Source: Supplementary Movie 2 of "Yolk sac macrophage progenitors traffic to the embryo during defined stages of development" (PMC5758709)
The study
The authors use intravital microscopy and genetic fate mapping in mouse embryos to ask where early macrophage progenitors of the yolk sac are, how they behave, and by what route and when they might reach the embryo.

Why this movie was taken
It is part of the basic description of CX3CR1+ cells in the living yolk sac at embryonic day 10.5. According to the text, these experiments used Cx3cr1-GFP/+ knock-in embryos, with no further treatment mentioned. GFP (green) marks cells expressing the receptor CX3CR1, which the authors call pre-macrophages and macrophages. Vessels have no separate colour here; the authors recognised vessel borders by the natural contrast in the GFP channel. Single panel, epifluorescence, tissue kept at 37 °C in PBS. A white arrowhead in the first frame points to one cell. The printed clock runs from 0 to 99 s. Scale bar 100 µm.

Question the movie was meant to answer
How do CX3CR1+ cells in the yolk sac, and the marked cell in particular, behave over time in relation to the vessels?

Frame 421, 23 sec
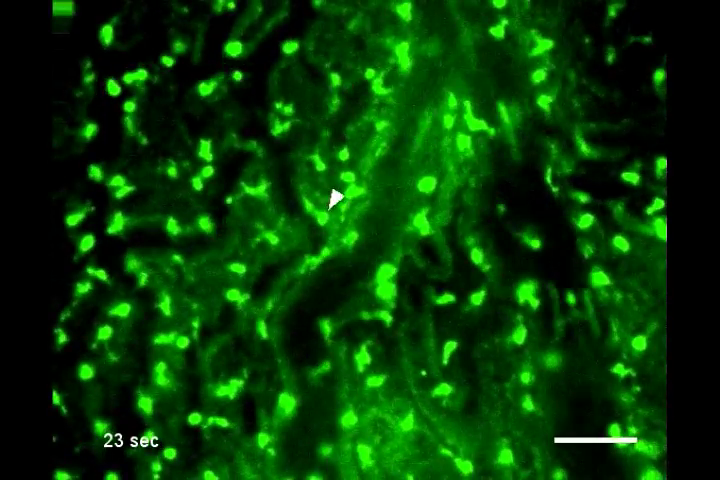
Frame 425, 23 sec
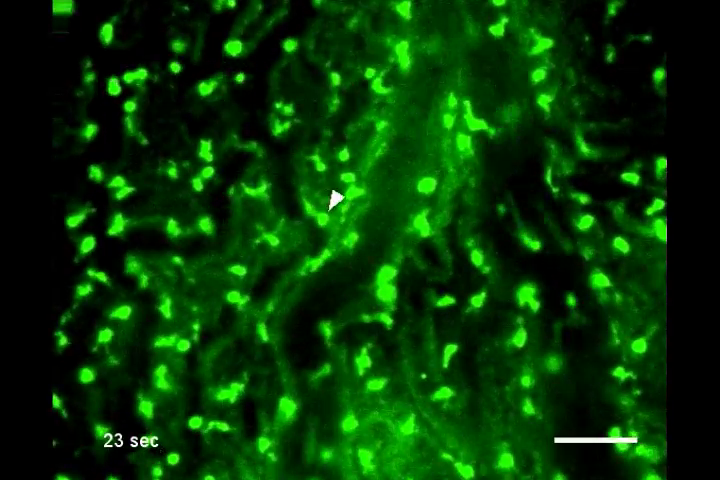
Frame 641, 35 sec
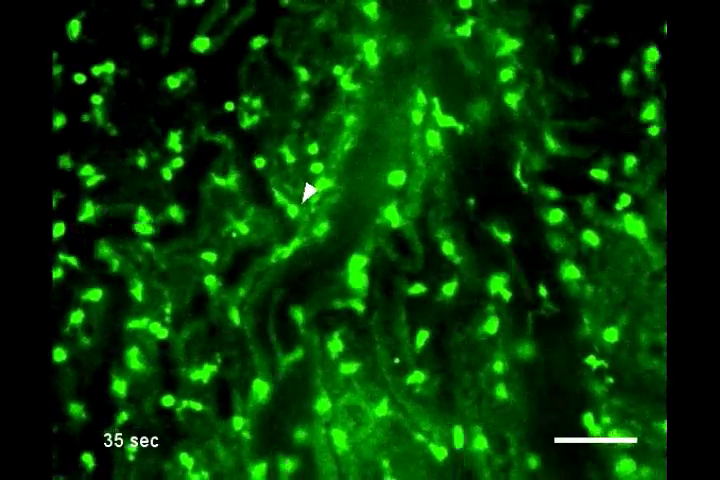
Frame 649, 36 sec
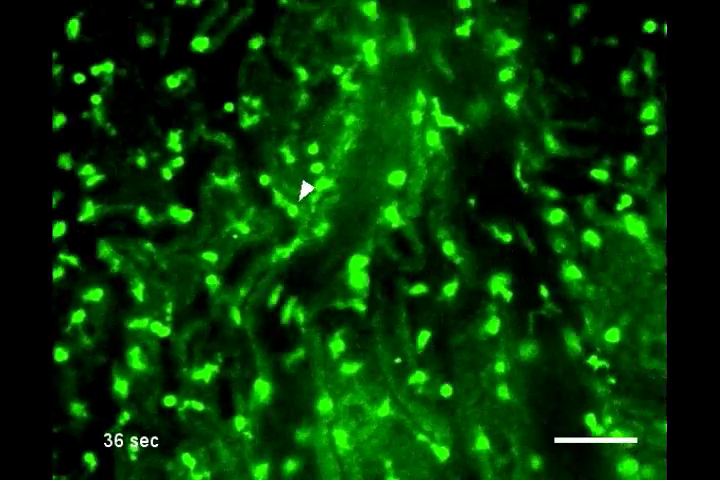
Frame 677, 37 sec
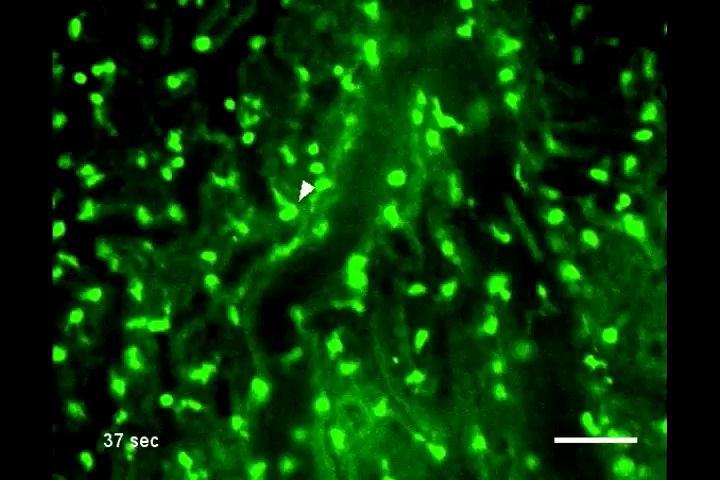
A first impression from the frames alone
One site holds a round CX3CR1+ cell for about 45 s while a second cell passes or exchanges with it. Seen: after the first pair separates at about 16.5 s, one compact cell stays at this spot until it starts to creep at about 57 s. At 37 s a newcomer reaches it and forms a broad oval, then two lobes, and at 38-39 s one cell leaves through the outlet to the central vessel. The remaining cell lies within a few micrometres of the original position. Inference: the site retains one cell without closing the lumen, as a local adhesive patch, side pocket or partial narrowing would. An identity swap during the overlap is not excluded, and would itself mean that one site catches cells in turn.

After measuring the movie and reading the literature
Stuck embryonic blood cell lets another by
In one small yolk-sac vessel of one mouse embryo, a single macrophage-lineage cell stayed almost still for over half a minute beside a fixed cell while, most likely, another cell went past it; what held it was not tested.

What cannot be tested comes first. The file has no vessel label, no depth and no identity label. A search of the whole field for other stopping places failed because tissue deformation swamped it. So neither the cause of the hold nor a special 'catching' site can be established.

What is seen. One CX3CR1+ cell is held in a small branch of the E10.5 yolk sac, next to a fixed elongated GFP+ cell. Relative to a nearby fixed macrophage it stays within about 2-3 um from 17.5 s to about 50 s, then creeps, and leaves at about 64-65 s. A second measure gives a dwell of 45.9 s. The finding's creep onset of 57 s is some seconds late. A newcomer arrives at about 35-42 um/s, overlaps the held cell at 37.4-37.8 s, and one cell leaves at about 38.3 s. The cell that remains is within about 1 px of the earlier place.

Pass or swap. In 2 of 2 episodes in this movie a cell left by the lower-left side while one stayed. In one event in Movie 1, a brighter cell moved on and a dimmer one stayed (by eye). I favour a pass, at about 0.75. Against this, the encounter covers about four distinct images, the cells are saturated, and the image jumps at 37.9 s, in the middle of it. I first read a short pause of the newcomer; it is a repeated image, and I withdraw it. Only mild slowing remains.

The marked cell had already stood still upstream for about 10 s, where a companion came up behind it. That weakens the idea that this spot is special. Its release near 11 s coincides with a change of focus, and the faster creep with a jump at 57.5 s, so handling or tissue motion may have played a part; a jump at 23.8 s did not release it.

Relation to print. The authors made this movie to show transient re-adhesion, and state that its meaning is unknown. Fig. 1 has no still from it; Fig. 3 shows macrophage protrusions in vessels, not linked to any stop. A guide to the same preparation says surgery alone gives some adherent leukocytes. What is left as new is timing and one probable pass.

Verdict. The event is real. One held cell in a vessel that others could get through is ordinary for adhering leukocytes; adhesion, narrowing and overlap in depth all remain open.

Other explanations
1. Narrowing, side pocket, or the fixed elongated cell obstructing the lumen. For: stop lies at that cell's end; newcomer slows mildly there; macrophage protrusions enter lumens in Fig. 3. Against: 2 of 2 other cells got out while one stayed. About 0.25; may combine with adhesion.
2. Identity swap. For: saturated, coarse sampling, image jump in mid-encounter. Against: lobe order, unchanged position, Movie 1. About 0.25 as the alternative on identity.
3. A special site that catches cells in turn. Against: the marked cell stopped elsewhere first, the newcomer did not stop if it passed, no later arrival tests it, clustering test failed. About 0.1.
4. Different depths or vessels overlapping in projection. Not excluded; mild slowing argues weakly against. About 0.15.
5. Tissue motion or refocusing moved the cells. For: jumps at 37.9 and 57.5 s and focus change near 11 s. Against: the 23.8 s jump did not release the cell; newcomer was travelling well before 37.9 s. Could contribute to timing; about 0.15. Drift as the whole explanation of the hold: below 0.03 after registration.
6. Division. Two separate cells approach in both episodes. Below 0.03.
Values overlap and need not sum to one.

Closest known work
Nearest: PMC5758709 (opened, source): same cell and movie, reported as transient re-adhesion. Left as new: only the timing and one probable pass by a second cell.
PMC7858264 (opened, passages): guide to the same kind of preparation; surgery alone causes some rolling and adherent leukocytes; neutrophils, rising with gestational age. Same behaviour class; offers a preparation effect as cause.
PMC10378177 (opened, passages): vessel-associated macrophages create ICAM-1 hot spots for neutrophils in inflamed adult gut; different tissue, age and state.
PMC3713423 (not available): a lead only.
PMC8962364 (title and opening only): leukocyte stalls in brain capillaries.
Ten searches at most were allowed; those run gave no report of one yolk-sac pre-macrophage passing a lodged one, but most full texts were not read.

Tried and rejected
Newcomer 'pause' at frames 661-664: withdrawn, it is a repeated image.
Brightness and size as identity marks: saturated, and area readings depend on merging or failed placement.
First site trace: mixed the cell with the elongated cell; replaced by a check. That tracker was restricted to a 3-px radius during 37.2-38.2 s, so only positions outside that window are used.
Hand-placed arrow as a track: jittery, coarse course only.
Landmark stack: some frames misplaced in 39.5-66 s (e.g. frame 1060), so medians are used.
Whole-field dwell scan: recovered the known site but was swamped by deformation edges; its other hits, which include many long dwells, are neither counted nor excluded.
A tiny dot drifting against the tissue is probably fixed dust (inference).

